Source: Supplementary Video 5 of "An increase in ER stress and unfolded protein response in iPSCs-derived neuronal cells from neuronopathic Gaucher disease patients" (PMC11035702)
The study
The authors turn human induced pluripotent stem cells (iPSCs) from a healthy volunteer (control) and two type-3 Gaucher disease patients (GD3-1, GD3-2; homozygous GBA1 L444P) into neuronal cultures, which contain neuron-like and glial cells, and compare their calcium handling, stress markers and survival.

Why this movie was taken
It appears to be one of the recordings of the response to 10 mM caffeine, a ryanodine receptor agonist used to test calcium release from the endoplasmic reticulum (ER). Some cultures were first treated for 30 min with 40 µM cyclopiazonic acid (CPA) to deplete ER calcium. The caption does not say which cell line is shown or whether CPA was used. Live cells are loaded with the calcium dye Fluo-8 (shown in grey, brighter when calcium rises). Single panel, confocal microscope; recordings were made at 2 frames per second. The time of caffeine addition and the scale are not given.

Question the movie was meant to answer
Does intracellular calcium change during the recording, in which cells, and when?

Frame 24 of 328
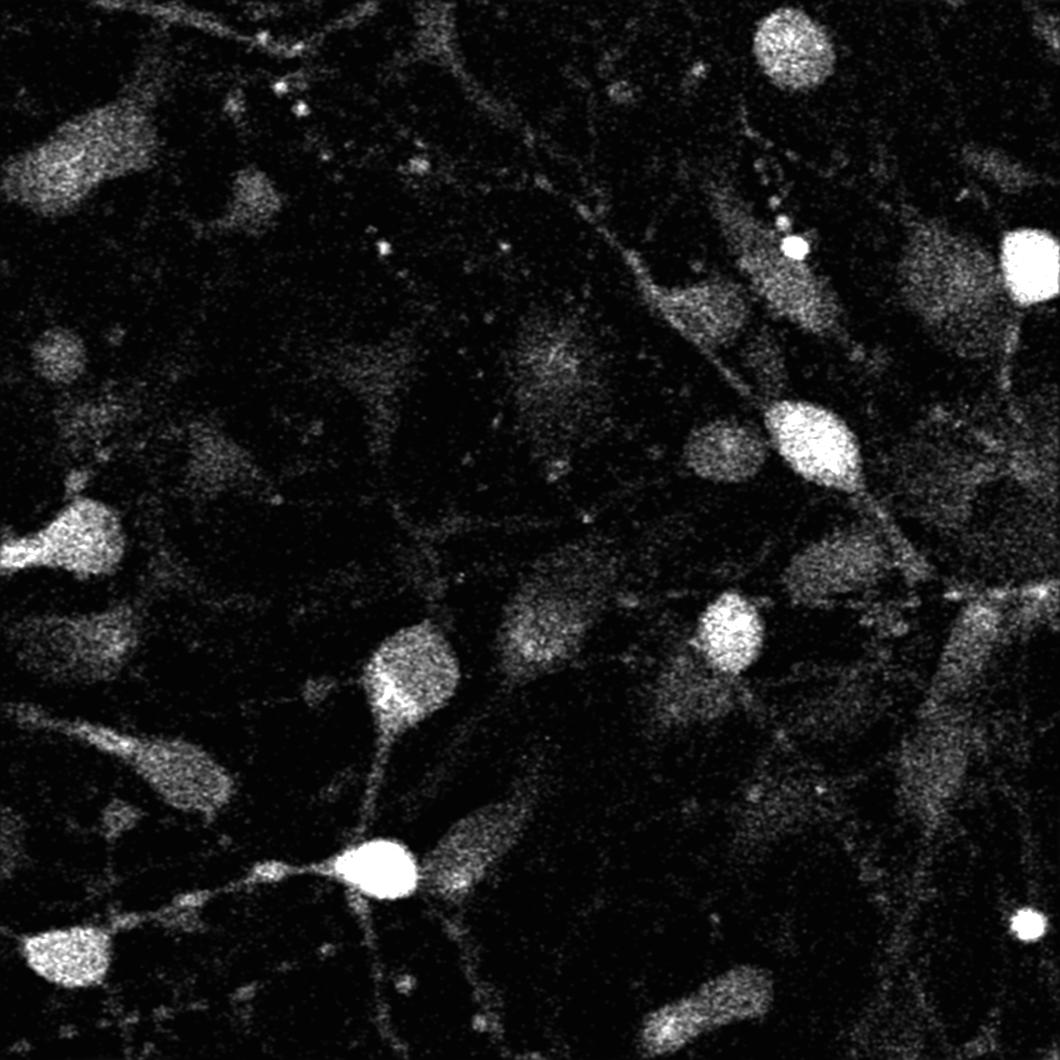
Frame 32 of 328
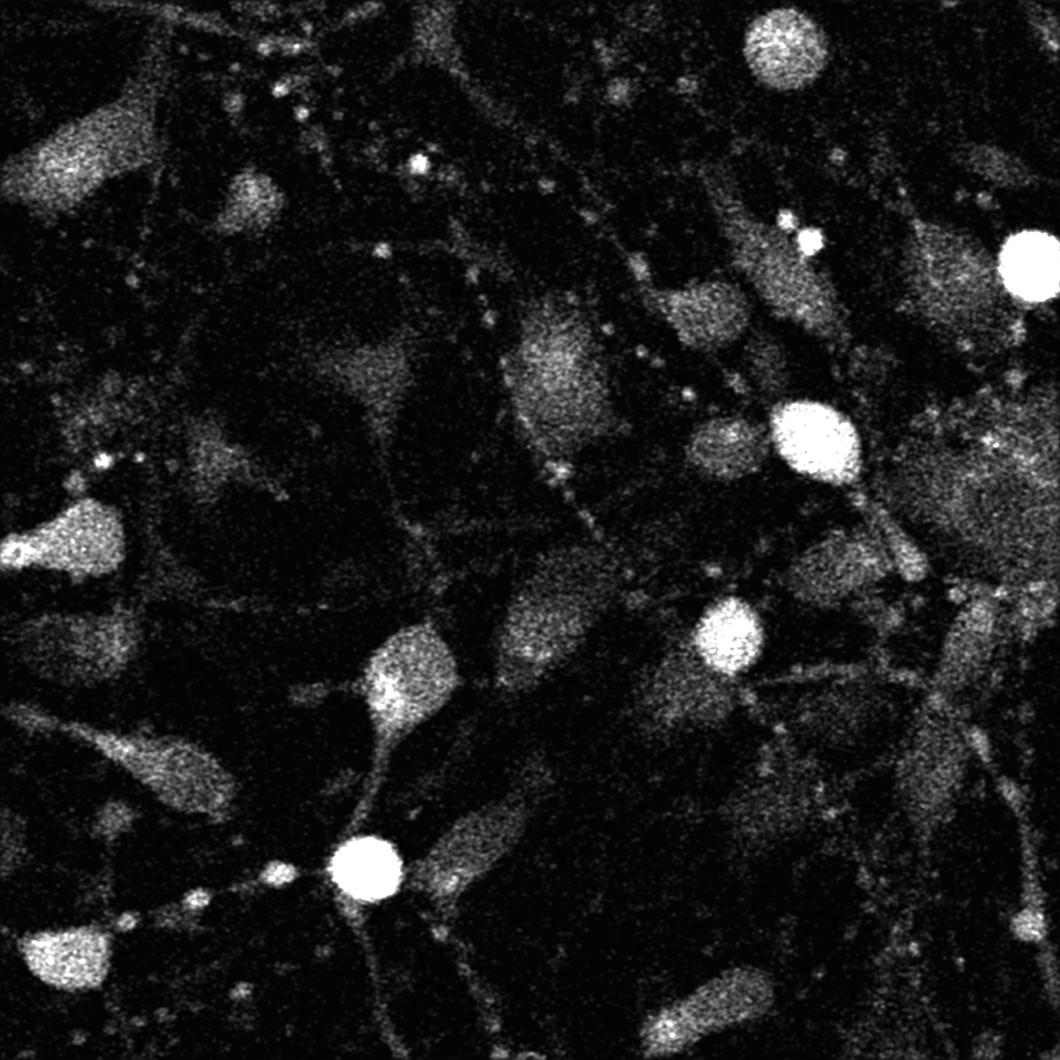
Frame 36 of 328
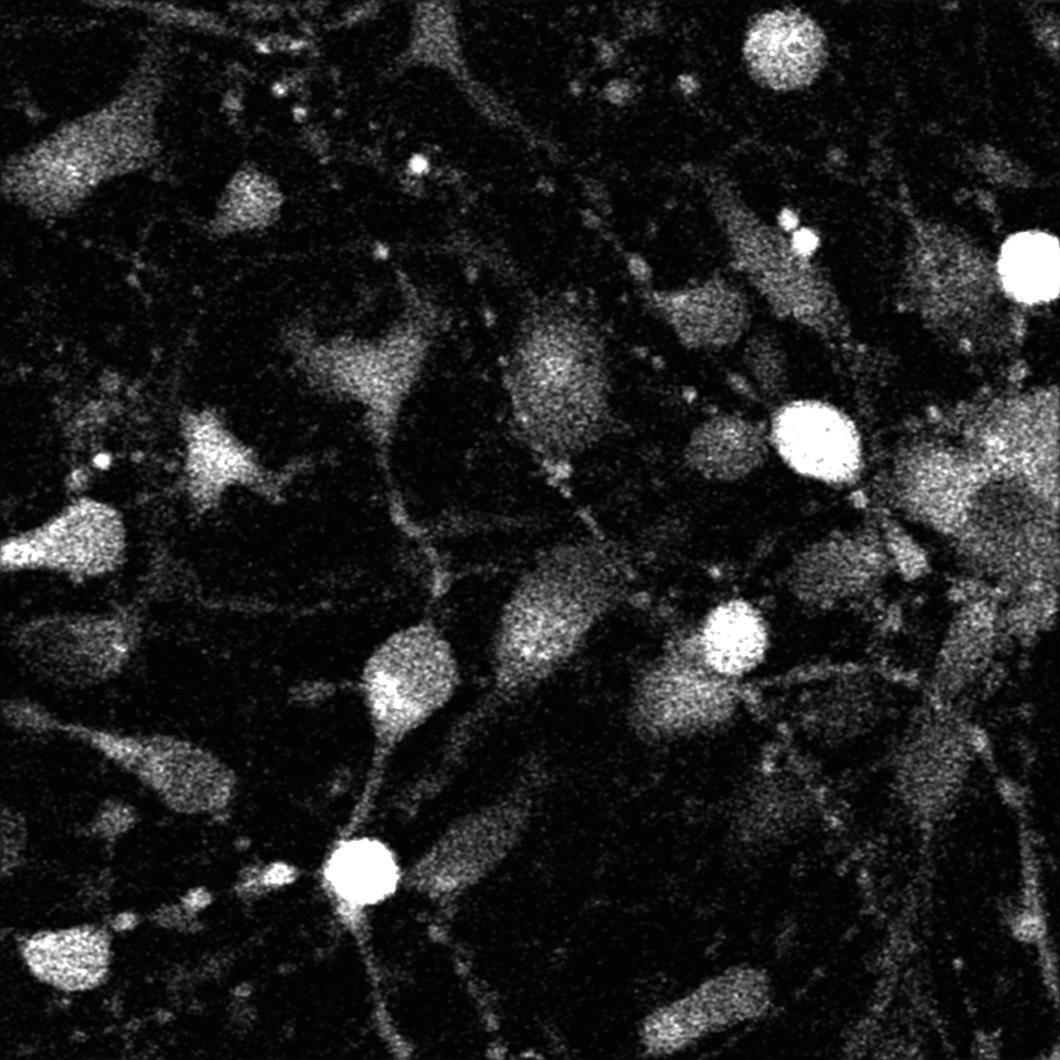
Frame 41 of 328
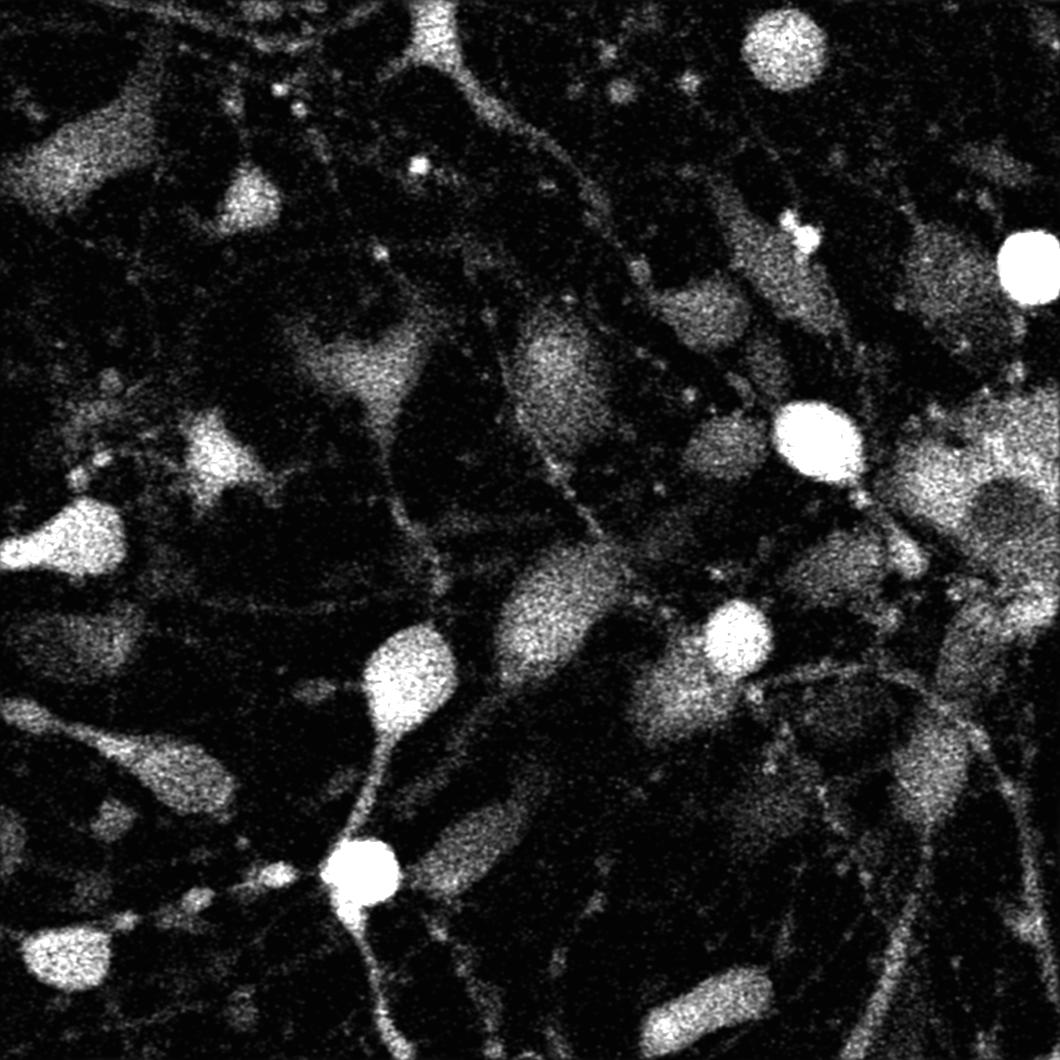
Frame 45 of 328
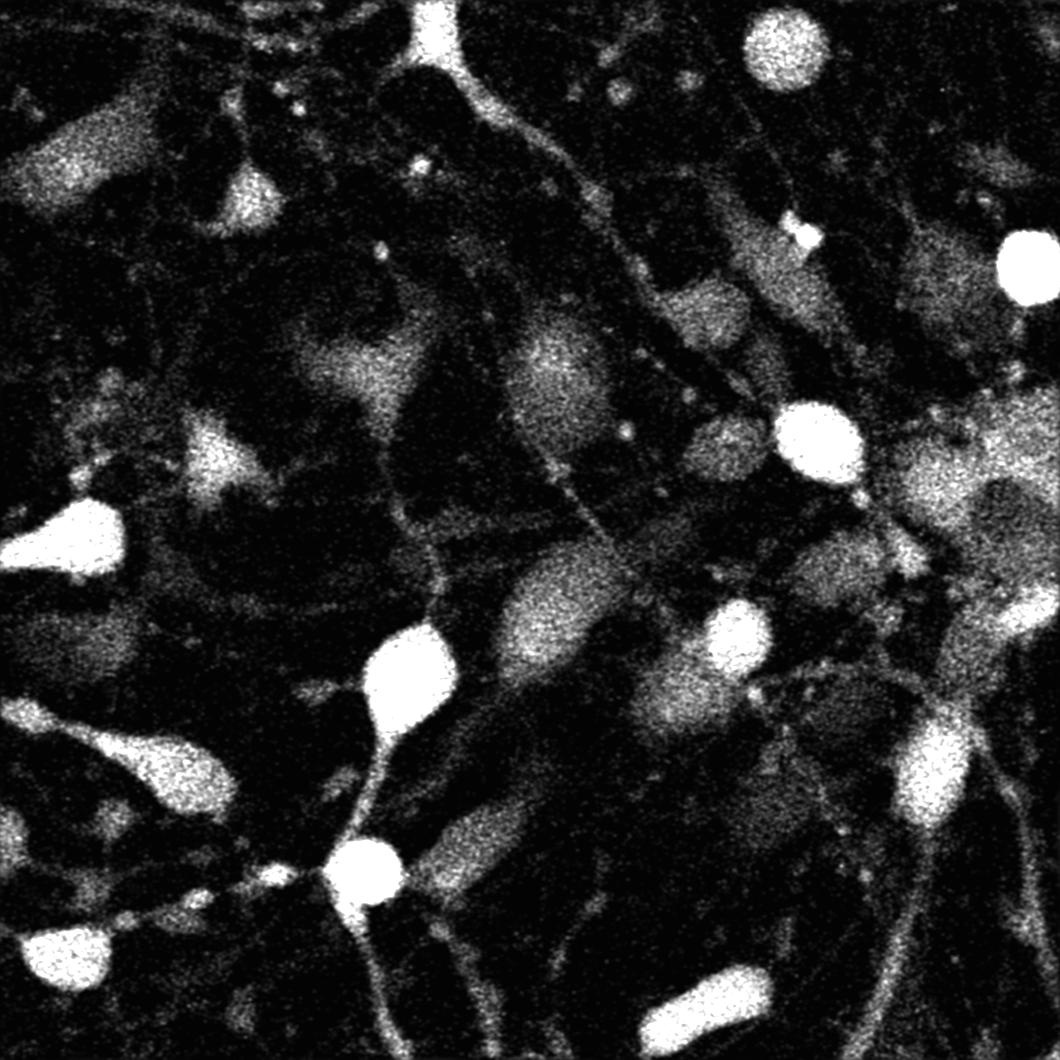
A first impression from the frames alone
Calcium rises in three ordered waves, with flat cells nearly synchronous between early and late neuron-like cells. Seen: a few neuron-like cells rise by frame 24. The scattered flat cells (broad, three-armed, star-shaped and others) rise together around frames 32 to 38. Most neuron-like cells ramp up from about frame 41 to frame 76. The flat cells are already dimming while their neuron-like neighbours still climb. No front passes between adjacent cells. Inference: one bath stimulus may meet cell classes with different thresholds, or the flat cells may respond to something the first responders release and then influence the late neurons. Simple drug arrival should order cells by position rather than by type.

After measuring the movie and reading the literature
Some flat cells answer caffeine before nearby neurons
After caffeine was added to this one patient-derived culture, about 7 of 12 flat-looking cells brightened nearly together some 7 to 8 seconds later, shortly before the cell bodies of most neuron-like cells, but three flat cells were late, two barely responded, and none of the paper's five other movies clearly showed the same order.

The tests that would settle the cause (cell-type staining, tracer dye, vehicle addition, blockers) cannot be run on these files, and the fairest class comparison available came out against a simple flat-then-neuron rule.

Caffeine opens ryanodine receptors and empties the ER of calcium. The field is the GD3-2, no-CPA example in Fig. 4a. Fluid arrives at frame 19, when mean brightness steps up and debris moves.

Seen: two neuron-like cells brighten within 2-3 frames. Seven of 12 flat-looking cells then rise together; the six measured automatically reach half-rise between frames 32 and 36 and are at 0.58-0.73 of peak by frame 76. Two of these six may be one cell. Fourteen neuron-like segments, at most 13 cells, reach half-rise between frames 40 and 59 and stay at 0.88 or more of peak. Clipping exaggerates that plateau, but little-clipped late cells also peak late.

Against: three flat-looking cells rise at frames 51-59 and two hardly respond. With the late three included, flat versus neuron-like is not significant (p=0.11), and resting brightness does not predict timing. The early flat cells were in effect chosen because they rose together. The gap between waves is about 2 s and the third wave is a continuum.

The reader was right that position does not set the order: a plane explains 3% of the variance and neighbours are no more alike than chance.

None of five other movies shows the clear order. GD3-1 caffeine has similarly scattered delays, but a neuron-like cell leads; control is too weak; large rises nearly vanish with CPA. Fast steps at addition appear in control and GD3-2 CPA movies but not in the other two CPA movies. In the GD3-2 CPA movie three of five flat cells rise and two fall: a hint at most, and focus could contribute.

Inferred, about 60%: a shared stimulus meeting cells with different lags, plus a disturbance from the addition. Process-before-soma delay is clear in only one of four late neurons traced. Relay through glia is untested and not excluded (about 12%).

The paper analyses response size, not timing; its two traces show unequal delays without comment. Caffeine release in cultured neurons, caffeine responses in astrocytes and ATP release on fluid handling are in print. What is left is a single-field ordering in a subset of cells identified by shape.

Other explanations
1. Signal relay from first responders through glia-like cells to late neurons (about 12%). For: near-synchronous scattered flat cells; 3 of 5 flat cells still rise in the GD3-2 CPA movie. Against: 2 of 5 fall there; no front or neighbour effect; no blockers. Untested, not excluded.
2. Drug arrival by position (about 8%). Against: no plane gradient, and nearby cells differ by over 20 frames (33 at (277,190), 58 at (362,224)). Arrival by depth is not excluded.
3. Focus or movement artefact (about 5% for wave 2; substantial for part of wave 1). For: local shifts of 4-6 px; a focus change could also explain the modest CPA-movie rises and falls. Against for wave 2: rises up to four-fold with stable outlines, and the large cell's dark nucleus persists.
4. Reader selection (about 15% that it accounts for most of the class difference). Adding the three late flat cells removes significance (p=0.11).
5. Display clipping contributes to 'still climbing': it hides true neuron-like peaks but does not explain later half-rise; little-clipped late cells also peak late.

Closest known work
Nearest opened: PMC9795003 (by keyword; Shkryl 2022). 10 mM caffeine in cultured hippocampal neurons releases ER calcium; under depolarization calcium rises first in dendrites and last in the nucleus. Same: agonist, dose, ER release. Differs: rat, single neurons, no flat-cell versus neuron order. LEFT AS NEW: only the order of a subset of flat cells before most neuron-like somata in one human iPSC field.
PMC11135129 (opened by keyword): 20 uM caffeine raises calcium in mouse astrocytes in slices and evokes ATP release. Differs: far lower dose, slow sustained rise, no timing against neurons.
PMC5610203 (opened by keyword): review; rinsing and medium changes release ATP, including from astrocytes. Differs: no caffeine.
PMC5640625 (abstract opening only): mechanically started astrocyte waves spread by gap junctions and ATP; here no front is seen.
PMC8313828 (opened by keyword): no hits for caffeine.
No report of this order was found in the searches made (titles and abstracts of open papers only).

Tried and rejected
Sweep across the field: plane fit and nearest-neighbour permutation, both null in Videos 5 and 3. Resting brightness as an objective stand-in for flat cells: no relation to timing. Area: rho -0.30, p=0.15, not significant. Neurites leading somata as a general cause: clear in one, slight in one, absent in one and unreadable in one of four late neurons; one first responder shows the reverse. Duplicate frames: none. Movement as the cause of wave 2: unlikely from outlines and amplitude. First segmentation run failed partway and was rerun. Segment 35 merges the small round neuron with the flat cell behind it and was left out of the class test.

